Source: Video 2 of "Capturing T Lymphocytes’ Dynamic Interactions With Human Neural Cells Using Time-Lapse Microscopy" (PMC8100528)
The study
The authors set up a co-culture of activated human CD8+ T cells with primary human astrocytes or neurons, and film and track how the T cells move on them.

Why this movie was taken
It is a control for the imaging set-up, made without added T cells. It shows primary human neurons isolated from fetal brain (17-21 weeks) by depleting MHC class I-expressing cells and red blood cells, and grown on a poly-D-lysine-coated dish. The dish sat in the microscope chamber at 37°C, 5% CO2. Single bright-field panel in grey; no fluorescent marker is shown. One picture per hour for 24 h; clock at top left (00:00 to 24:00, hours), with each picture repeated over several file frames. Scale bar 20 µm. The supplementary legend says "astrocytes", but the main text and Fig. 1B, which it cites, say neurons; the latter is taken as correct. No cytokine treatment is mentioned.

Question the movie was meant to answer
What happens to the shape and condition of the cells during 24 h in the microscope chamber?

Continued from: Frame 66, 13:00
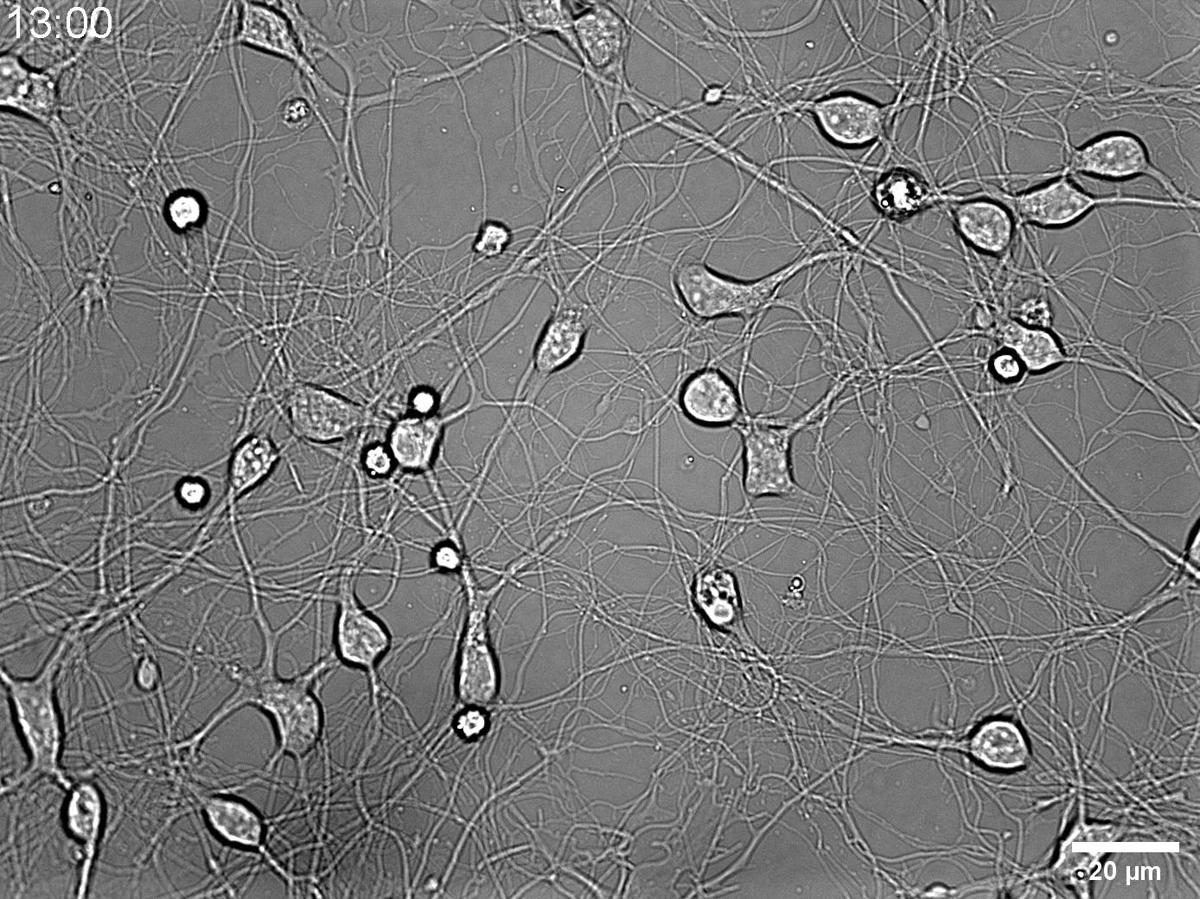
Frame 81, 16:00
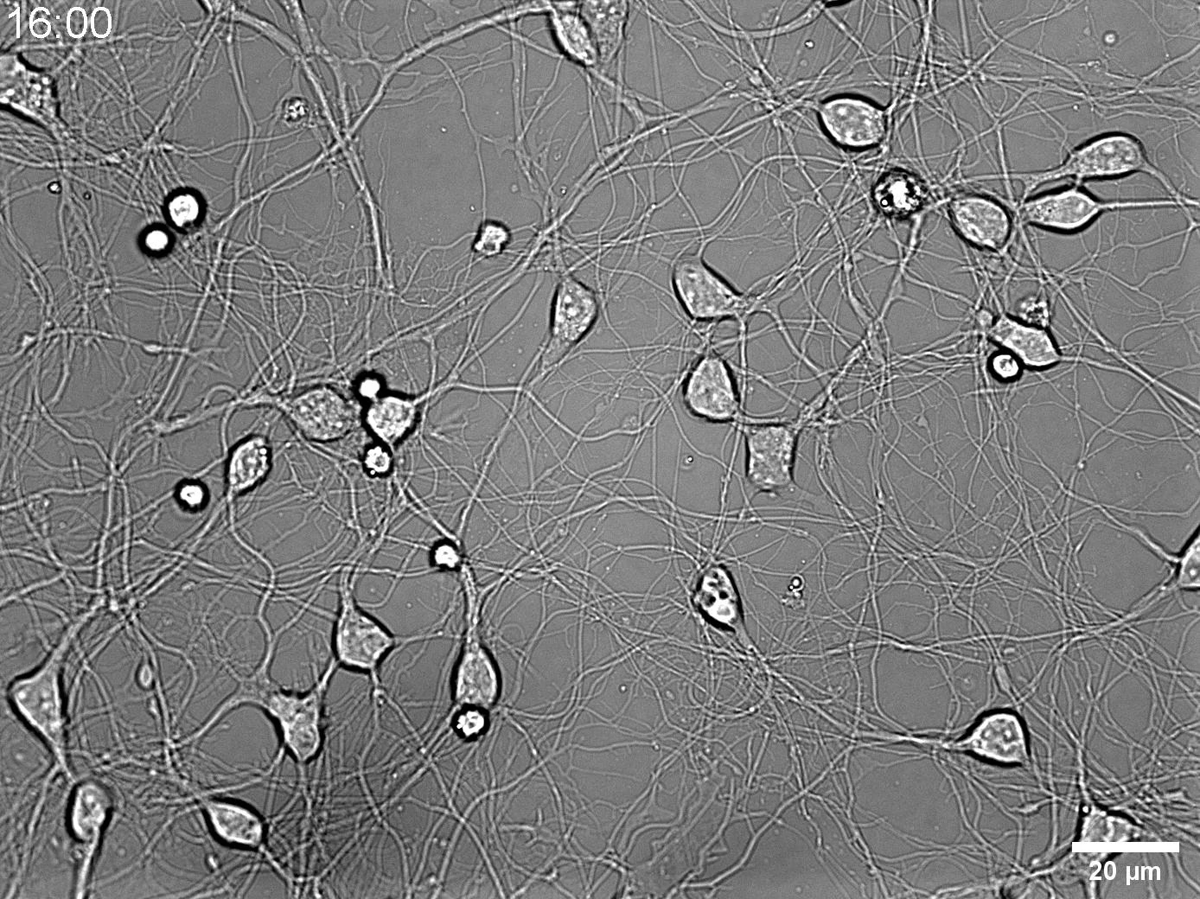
The neurons are trading one process for another, extending some while withdrawing others, so membrane and cytoskeleton are still being redeployed after 16 h. In the central-left cluster, the flatter soma sent a process outward: about 13 µm long with a splayed, growth-cone-like tip by 14:00, it reached roughly 24 µm by 16:00, meeting the neurite bundle to its left. Slowing after the first hour could reflect contact with those neurites. The tethered soma beside it drew away from the tapered neuron by about 5 µm, mostly by 14:00, narrowing toward its link; its upper sphere went with it while the lower one stayed.

Meanwhile the upper cell of the central pair drew its thick extension back into a compact soma, mostly by 15:00, and the tapered neuron's neck emptied again with its rear still in place. Neither bulge became a completed migration step. The cable past the dark refractile body and its splayed tip vanished together by 14:00, as expected if one process withdrew; a thick bundle now links that body to the squared neuron. The right-edge neuron's long process held until 15:00 and kinked by 16:00.

The upper-left soma left the field by 15:00, when a process there frayed into many fine branches; a smooth cable ran there again at 16:00. A new refractile sphere appeared beside an older one by 14:00; with no soma lost nearby, it probably drifted in. The vacuolated cell remains unlysed, and neurites are not broadly beaded.

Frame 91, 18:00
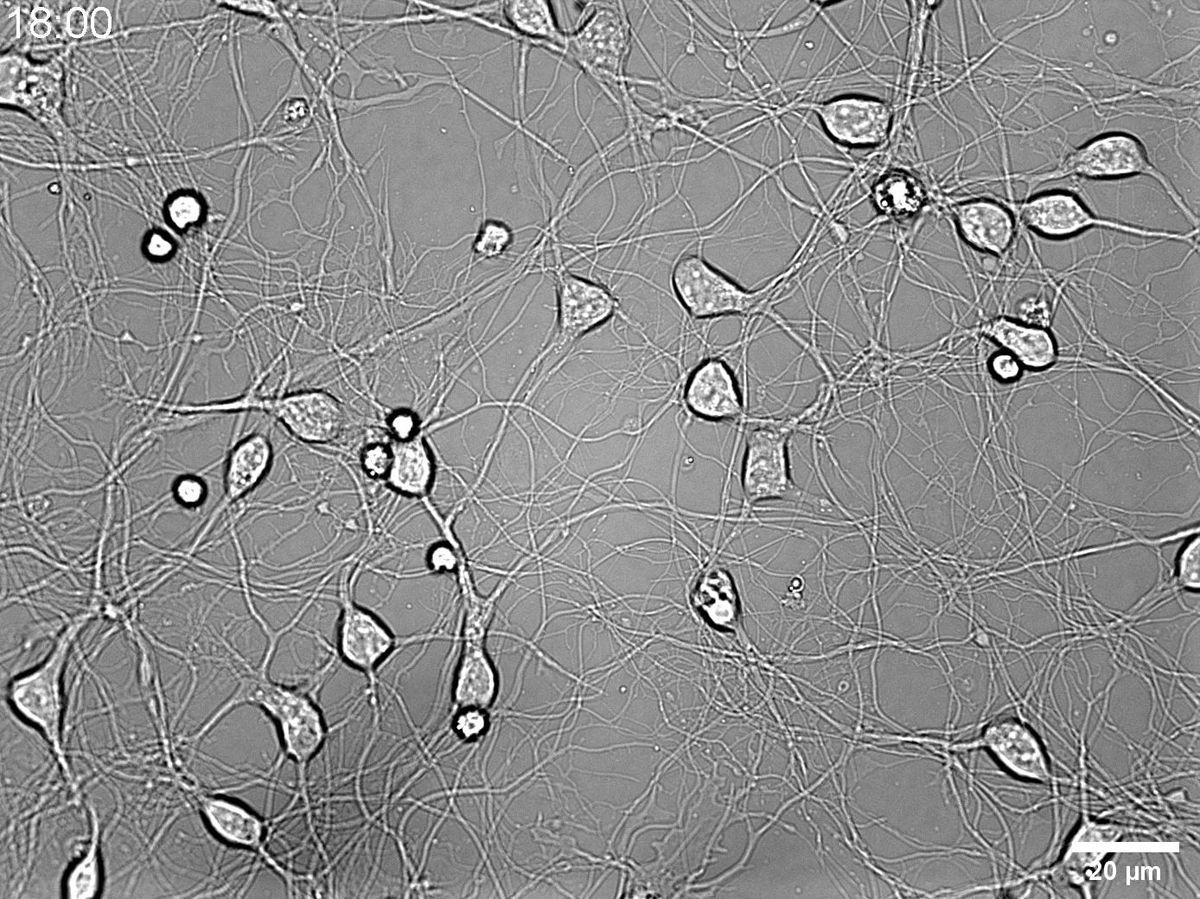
The neurons are migrating again in bursts at 18 h, so their motors and adhesions still work. In the central-left cluster, the tethered soma slid about 10 µm toward the tapered neuron, mostly after 17:00, its largest shift so far. Its upper sphere moved too while the lower one stayed put and the soma slid past it, supporting the view that only the upper one travels with the cell. The flatter neighbour moved 2–3 µm the other way, along the process it had sent out, which became thicker and straighter. That probably reflects consolidation under tension, with microtubules bundling behind the tip.

The lower-left spindle neuron also advanced about 11 µm toward the field edge, almost entirely after 17:00. Along the top, a compact soma appears to pass its granular neighbour and return, though hourly frames leave its identity uncertain.

The thick bundles at the top and beside the dark refractile body loosened, while a splayed, growth-cone-like tip appeared at upper left. The vacuolated cell remains unlysed, and neurites show no widespread beading.

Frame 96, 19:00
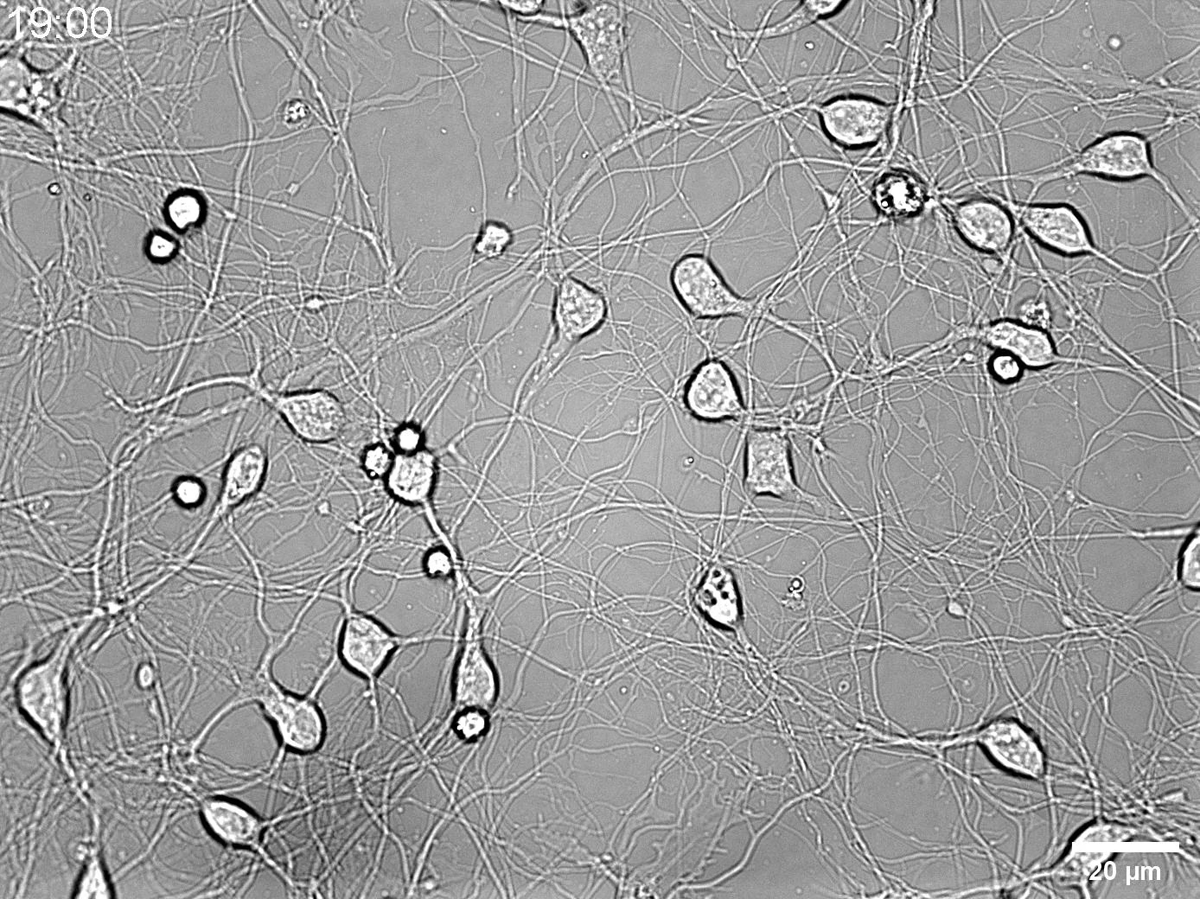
The neurons are giving back some tension and re-routing processes, with shorter soma movements than in the previous hour. In the central-left cluster, the flatter neuron's process, straight at 18:00, now arches and curls toward its far end. It has probably lost grip or pull there, which weakens my suggestion that it had consolidated. The tethered soma rounded up after its slide and moved only about 2 µm farther; its upper sphere followed by about 3 µm while the lower one stayed.

The multipolar neuron below gathered its soma into a rounder shape, with a distinct process toward its neighbour. Along the top, the granular neuron's knotted branch is gone and a smooth, arched bundle runs nearby, suggesting withdrawal or re-bundling.

The isolated swelling on a neurite near the left-edge neuron, stretched thin at 18:00, is again the oval bead about 4 µm long that has sat there since 05:00. Its shape therefore changes reversibly, as a local cytoplasmic or cargo-filled swelling under varying stretch might; it is no sign of new injury. The vacuolated cell has several distinct round inclusions but remains unlysed, and beading is not widespread.

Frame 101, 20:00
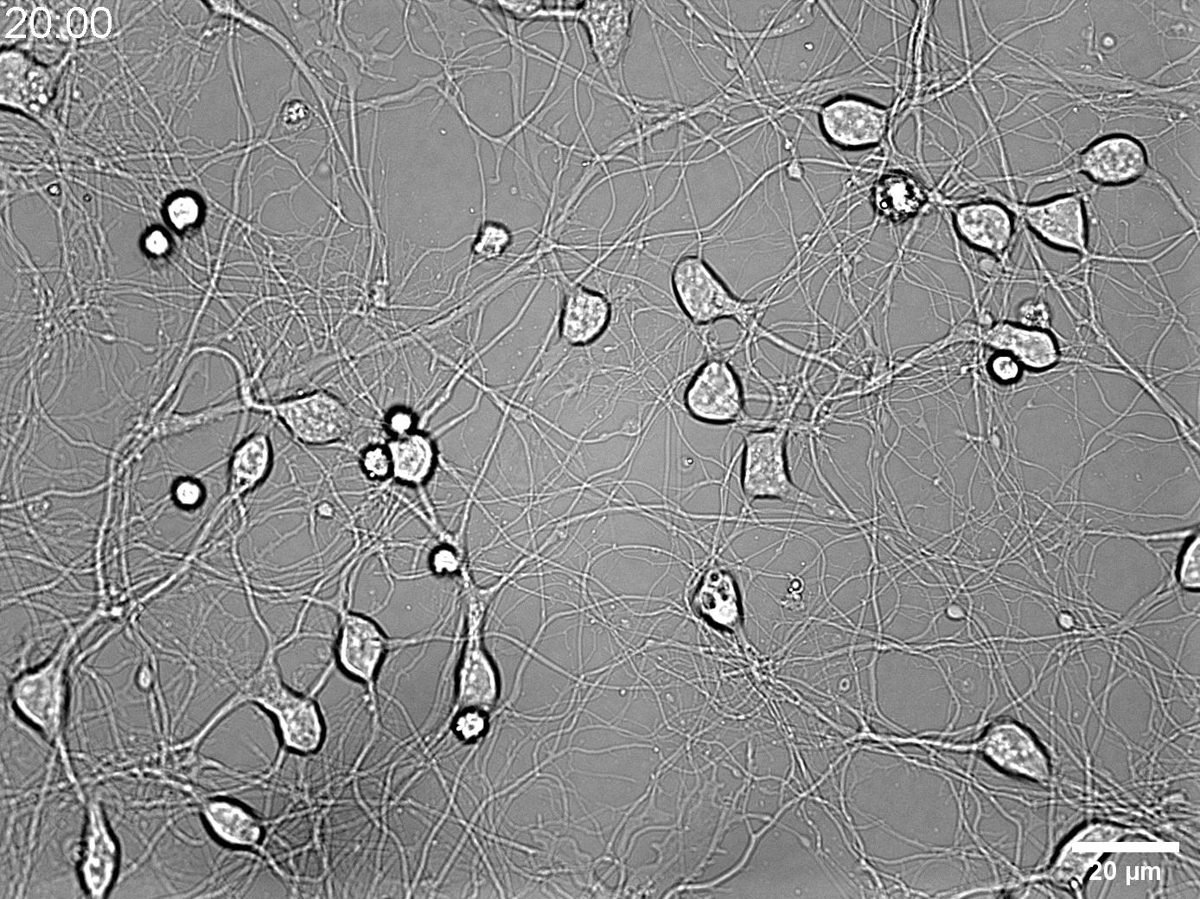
The neurons are partly undoing their recent moves, which suggests that tension between opposing processes, more than steady directed migration, sets where each soma sits. The tethered soma in the central-left cluster slid back about 3 µm from the tapered neuron, and its upper sphere travelled with it while the lower one stayed put. Its thick link opened into thinner strands, probably as bundled neurites separated. The flatter neuron's arched process buckled into a tight hook as its soma stretched, further evidence that this process lost its pull. The lower-left spindle neuron returned roughly 8 µm from the field edge, another reversal.

Other somata changed shape in place. The neuron above the cluster rounded its lower end and no longer shows its thick tapering process, probably by retraction. In the upper-right group, the lens-shaped neuron became triangular while the neighbour above it rounded, consistent with redistributed pull. The vacuolated cell's inclusions rearranged without lysis, and neurites remain largely continuous.

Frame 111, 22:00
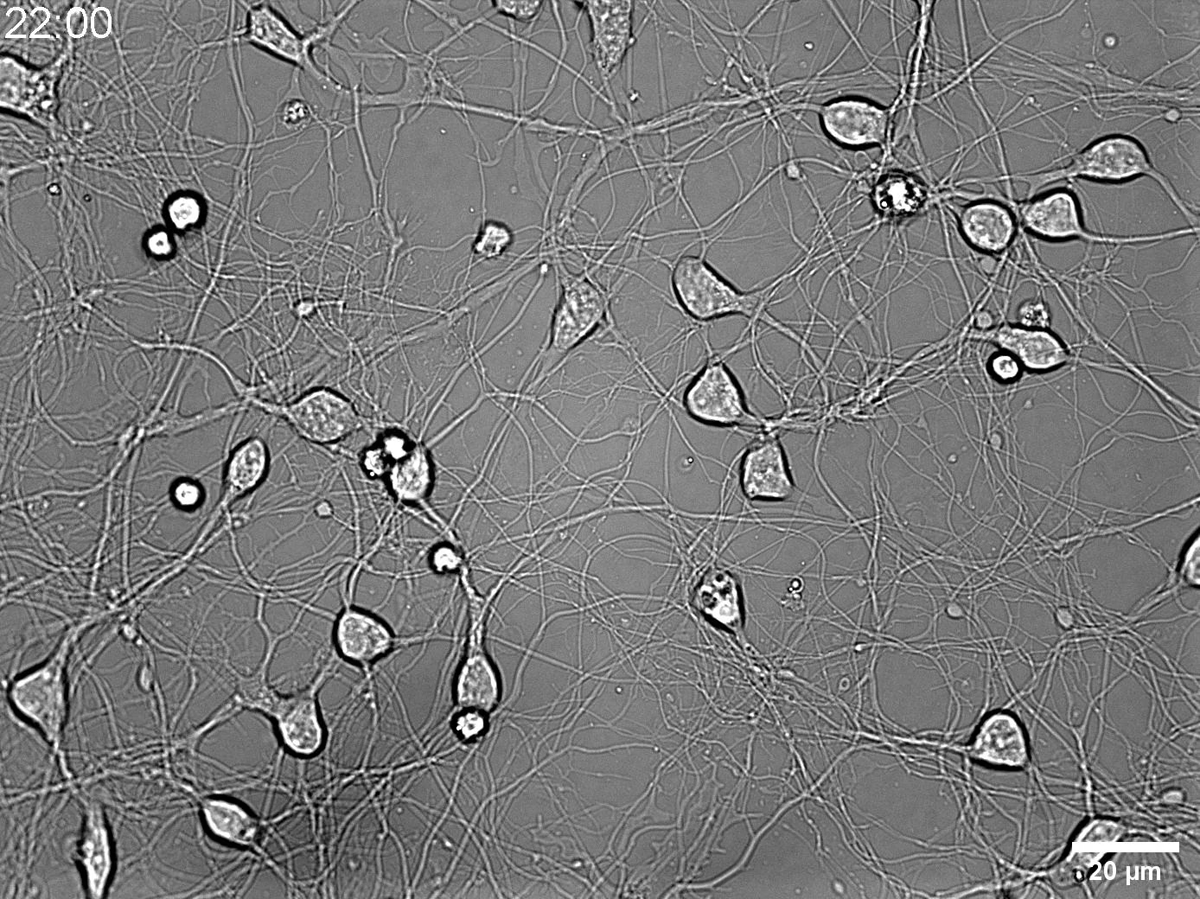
The neurons are restoring pull in processes that had slackened, so the apparent losses two hours ago were reversible. In the central-left cluster, the flatter neuron's hooked process opened progressively and now runs nearly straight into the bundle to its left, probably re-tensioned or re-anchored. The neuron above drew out a tapered process again and became spindle-shaped, so its rounding at 20:00 was a temporary withdrawal.

The tethered soma slid back about 3 µm toward the tapered neuron. Its upper sphere moved about 5 µm and now touches the lower one, which stayed put.

Soma migration continues too: a neuron entered at upper left after 21:00, advancing at least about 10 µm in an hour. At the right edge, a second soma came into view at 21:00 behind a long leading process and was out of sight again by 22:00, leaving that process in place. In the upper-right group, the triangular neuron compacted into a teardrop with a straight process, while the squared neuron tapered toward the junction with the cell above, both consistent with shifting tension. At 22 h the vacuolated cell remains unlysed and most neurites continuous.

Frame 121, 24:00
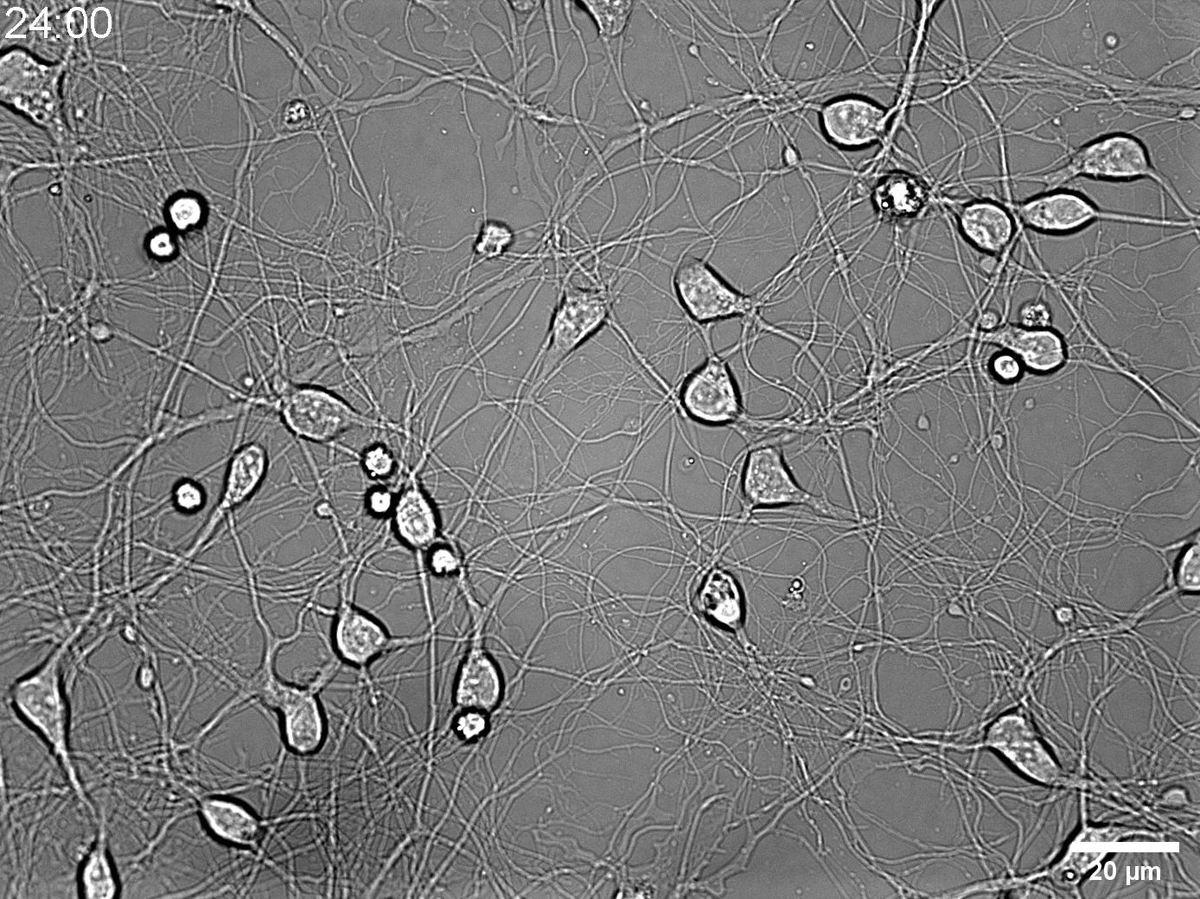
The neurons are still pulling their somata along neurites and rebuilding processes at 24 h. The tethered soma slid about 8 µm toward the tapered neuron, roughly 4 µm each hour, and now reaches the sphere on their link. Its travelling sphere crossed to the far side by 23:00, then moved about 11 µm back, so its attachment shifts around the cell surface. A long straight process also runs down from this soma at 24:00; a thinner line already lay along that route at 23:00, so thickening or re-tensioning of an existing neurite is likelier than fast outgrowth.

The multipolar neuron re-routed its left branch upward, the lower-right neuron elongated, and the squared neuron exchanged its pull toward the upper junction for a new process after 23:00. The upper-left newcomer withdrew from view by 23:00.

The vacuolated cell keeps several inclusions, slightly rearranged, without lysing. With no visible lysis or widespread neurite beading, the chamber appears tolerable for 24 h, though bright field cannot exclude subtler stress.

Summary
Neurons hold their somata between adhesions and neurites. Actomyosin and microtubule motors probably set the balance of pull, although bright field cannot measure force. Over 24 h the neurons kept rebuilding their processes, while most somata fluctuated around a position. After subtracting a field shift of roughly 4 µm, nearly all of it before 02:00, most ended near their starting sites.

The lower-left neuron moved in bursts and reversed repeatedly: it left the field in the first hour, a neuron that is probably the same one returned by 04:00, and further reversals followed (07:00–10:00, 18:00–20:00), ending close to where it began. Two cells were clear exceptions. The tethered central-left soma ended about 13 µm nearer the tapered neuron after back-and-forth moves, including a 5 µm retreat at 13:00–16:00 and slides around 18:00 and 22:00–24:00. The large granular cell at upper right moved one way and left the field by 09:00. The tethered soma's flatter neighbour extended a process from 13:00 to 16:00, which slackened at 19:00–20:00 and straightened by 22:00. The right-edge neuron repeatedly sent out and withdrew a long process, with a growth-cone-like fan at 06:00. Other neurons widened, rounded or swapped processes reversibly, and bundles formed and loosened throughout.

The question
The movie answers partly: shape clearly, condition only by morphology. Neurons changed shape continually and often reversibly, but most somata that stayed in view kept smooth outlines, and most neurites remained continuous. Comparing 00:00, 07:00, 13:00, 19:00 and 24:00 shows no widespread swelling, shrinkage, beading or network loss. Isolated pale swellings a few micrometres long were present early and also appeared later, for example beside upper-right somata from 13:00, but stayed scattered. The vacuolated cell remained unlysed, and most refractile spheres were there from the start; the one added by 14:00 probably drifted in. The chamber therefore appears tolerable for 24 h. Without viability, calcium or electrical measurements, subtler stress remains possible, and one field without an incubator-kept comparison cannot establish normal health.

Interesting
1. Somata move far more than they are displaced. Opposing neurite tensions may anchor them, with net movement when one side wins. In other migrating neurons, leading-process extension raises membrane tension, which activates actomyosin at the rear and moves the soma (PMC11790904); whether that operates here is unknown. I am moderately confident in the tension balance. Cutting single neurites by laser, or inhibiting myosin II during frequent imaging, would test this.

2. One refractile sphere travels around the tethered soma while its neighbour stays fixed. The movement is clear; its cause is not. Surface flow, neurite pulling or a motile small cell could explain it. Membrane, actin and death markers with minute-scale imaging would separate these. Most other spheres persist, perhaps because few phagocytes remain after MHC class I depletion; adding microglia would test that.

3. The vacuolated cell starts rounded, with one large dark inclusion among smaller ones. That inclusion roughly halves in area over the first 3–4 h, and by 13:00 the cell is tapered with several inclusions, which it still has at 24:00. This could be vacuole fission and emptying, or a phagocyte handling debris; confidence is low. Lysosomal dye plus neuronal and microglial markers would help.

